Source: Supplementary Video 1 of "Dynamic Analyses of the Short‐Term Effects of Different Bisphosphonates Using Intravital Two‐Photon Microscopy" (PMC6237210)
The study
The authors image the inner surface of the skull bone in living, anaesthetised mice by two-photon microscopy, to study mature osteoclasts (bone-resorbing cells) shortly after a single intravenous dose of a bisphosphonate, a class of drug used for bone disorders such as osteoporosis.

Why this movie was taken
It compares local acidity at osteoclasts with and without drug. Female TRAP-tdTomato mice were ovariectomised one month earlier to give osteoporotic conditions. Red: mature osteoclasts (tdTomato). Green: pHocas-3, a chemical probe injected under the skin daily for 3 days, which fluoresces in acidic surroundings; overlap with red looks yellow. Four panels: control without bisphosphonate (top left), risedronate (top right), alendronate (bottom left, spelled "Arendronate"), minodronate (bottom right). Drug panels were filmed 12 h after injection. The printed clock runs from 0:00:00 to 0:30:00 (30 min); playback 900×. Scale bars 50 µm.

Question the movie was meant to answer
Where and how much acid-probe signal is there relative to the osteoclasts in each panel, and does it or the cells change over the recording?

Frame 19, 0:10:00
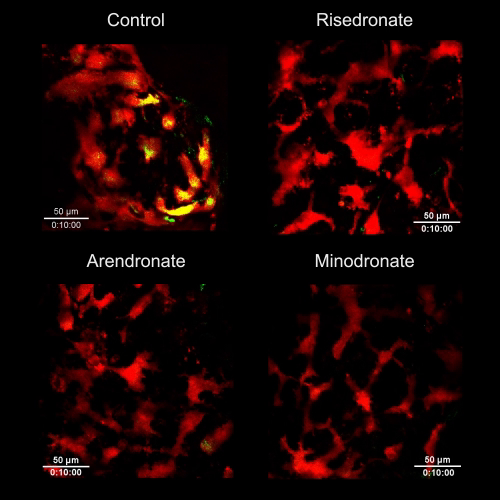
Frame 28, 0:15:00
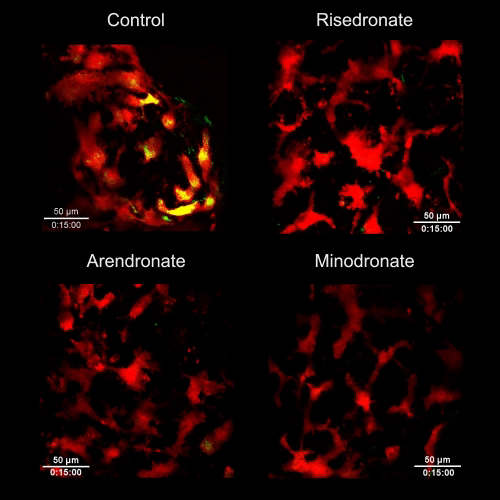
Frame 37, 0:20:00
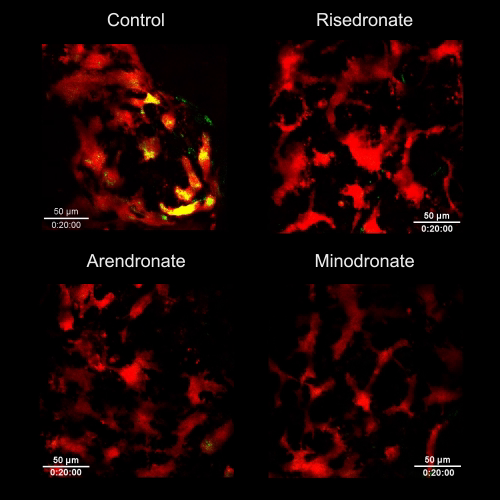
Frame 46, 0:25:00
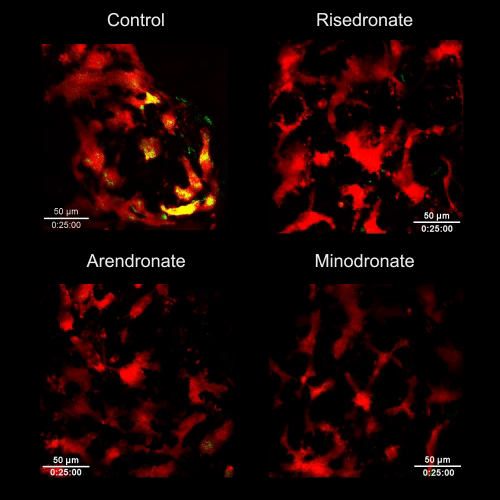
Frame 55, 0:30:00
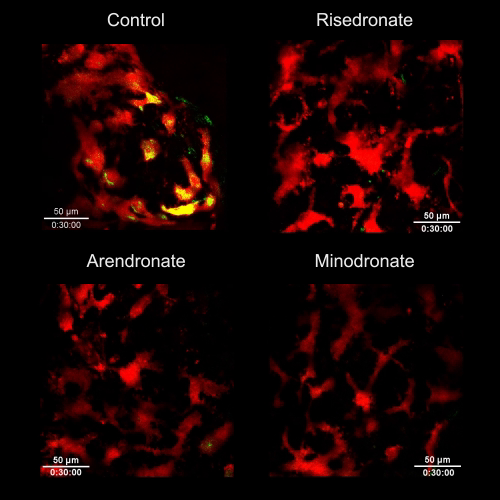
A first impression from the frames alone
A non-acidic osteoclast builds a curved acid band along one edge within about 10 to 15 minutes. Seen: this cell has only weak, diffuse pHocas-3 signal early. A thin arc appears along one edge by 0:20, strengthens at 0:25 and is bright at 0:30, while its tdTomato body stays in roughly the same place. Known: resorbing osteoclasts acidify a compartment bounded by a sealing zone, and the probe anchors to mineral and brightens in acid. Inference: this may be the onset of a resorption site in vivo, starting as a crescent (trench-like) and not as a filled patch. Alternatives are a sloping bone face coming into focus, or the cell moving over mineral that was already acidic.

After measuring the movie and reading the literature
Acid signal shifts to one osteoclast's edge
In one untreated bone-resorbing cell, a faint central patch of acid-probe signal fades and is replaced over about 15 minutes by a brighter curved band near one edge, but the cell was not signal-free beforehand, most other cells in the same field also changed, and a shift in focal depth cannot be ruled out.

A depth series, bone channel and actin marker are needed to show that a resorption site began. None exists in this file, so the cause is untested.

A resorbing osteoclast pumps acid into a sealed space against bone, and pHocas-3 glows there. The first reader saw a non-acidic cell build a curved acid band. The band is real, in 1 of 13 green objects in the Control panel; the account of what preceded it is not right.

The movie has seven time points, 5 min apart. Band pixels rise from 15 at 0 min to 28 at 15 min and 91 at 30 min, unsaturated, over four successive real frames. But the cell began with a central green patch. Its total green fell from 5769 to 4040 by 10 min and then rose to 7875, while the centre faded from 2163 to 562. The peak shifted about 4-6 um outward, and the red cell edge advanced 3-4 um the same way. So signal was rearranged and ended somewhat brighter.

It was not a lone event. Of 13 objects, 5 ended at least 1.2 times brighter, 5 at 0.6 or less, and 3 near unchanged. Losses cluster in the upper field and gains in the lower (rho 0.65, p 0.017), and green change tracks red change (rho 0.84). That is what a slow depth or tilt change would give. Against it, red alone shows no significant gradient, there is no consistent radial flow, and small outer marks hold their brightness. The laboratory's earlier protocol used projected stacks, but this paper does not say. The gradient used hand-drawn objects and was tested after seeing the counts. I put depth or tilt at about 50%, movement of the acid zone with the cell at 40% and a new site at 8%.

The other movies carry no acid probe, and the drug panels hold too little green to be a fair negative control. The source text and Figs. 1 and 2 report no edge band or time course; I could read only the legend of Supplementary Fig. 1.

The kind of behaviour is known. The nearest paper I opened, PMC5482982, says Maeda et al. (2016) saw a crescent-shaped acid-probe zone moving over bone in living animals, and shows pits turning into crescent-led trenches in culture. What would be new is a central patch giving way to an edge band within 15 min, in one cell with depth uncontrolled. I score it low.

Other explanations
1. Acid zone moving with the cell (about 40%).
For: band, red centroid and red edge move the same way; lateral image drift is <=0.15 px in Control; cells in all panels change shape, red 30-min correlation 0.83-0.90.
Against: the field-wide pattern above; the band could also be in the cell rather than at bone. Signal in acid vesicles moving to the rim is included in this share.

2. New resorption site starting as a crescent (about 8%).
For: band pixels rise about sixfold.
Against: the cell already carried signal, its total gained only 1.4x, the centre faded meanwhile, and 4 of the other 12 objects also gained >=1.2x.

3. Codec, saturation, unmixing or repeated-frame artefact (about 2%).
Against: unsaturated, four real frames, high-pass red-green correlation in the band not negative (0.07 to 0.56).

Caution: apparent synchrony of late gains is partly built in by choosing pixels dim at 10 min and bright at 30 min. Windows 0-20 and 5-25 min also show many gains and losses (115/200 and 129/126 px).

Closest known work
Nearest paper opened: PMC5482982 (passages). It states that Maeda et al. 2016 (Nat Chem Biol) showed intravitally, with an acid-sensitive probe, a crescent-shaped zone moving over the bone surface. Same: crescent, acid probe, in vivo, moving. Its own data: in culture about 80% of trench-forming cells begin with a pit and the ring then becomes a crescent, over hours. I did not find Maeda itself in the search and know it only through this citation; PMC7604953 (passages) credits pHocas-3 to it. Left as new, if real: a fading central patch replaced by an edge band within about 15 min, in one cell.

PMC3827903 (passages): crescent actin rings in trail-forming osteoclasts; fixed, in vitro.

PMC5775424 (passages): pHocas-3 every 5 min in living skull, projected stacks with 3 um steps, index varying over time; no edge band in the passages read.

PMC6443987 (passages): review of resorbing and non-resorbing states and live conversion; no crescent onset in what I read.

PMC3605329 (abstract opening only, not opened): crescents of sealing-zone nodules.

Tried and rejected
- Lateral drift as cause: <=0.15 px over 30 min in Control red, <=0.2 px in green.
- Abrupt focus jump: change per interval is flat.
- Bowl-like expansion by optical flow: no consistent radial flow; not validated on a known drift case, so it does not exclude drift.
- Global brightening: Control mean green fell 7.34 to 5.68.
- Field gradient as a test of depth/tilt: present in green, not significant in red. This went against my first reading, which favoured movement, and I lowered that share.
- Drug panels as negative control: 0-3 gained px against 163, but little green to move. The alendronate ROI in a check had its centre wrongly placed near the printed scale bar and is discarded.
- S2 and S3 as replication: gradual gain and loss (20-min correlation 0.855, 0.870), cannot report acid. S4 and S5 not opened for that reason.
- Supplementary Fig. 1 picture: could not be shown.

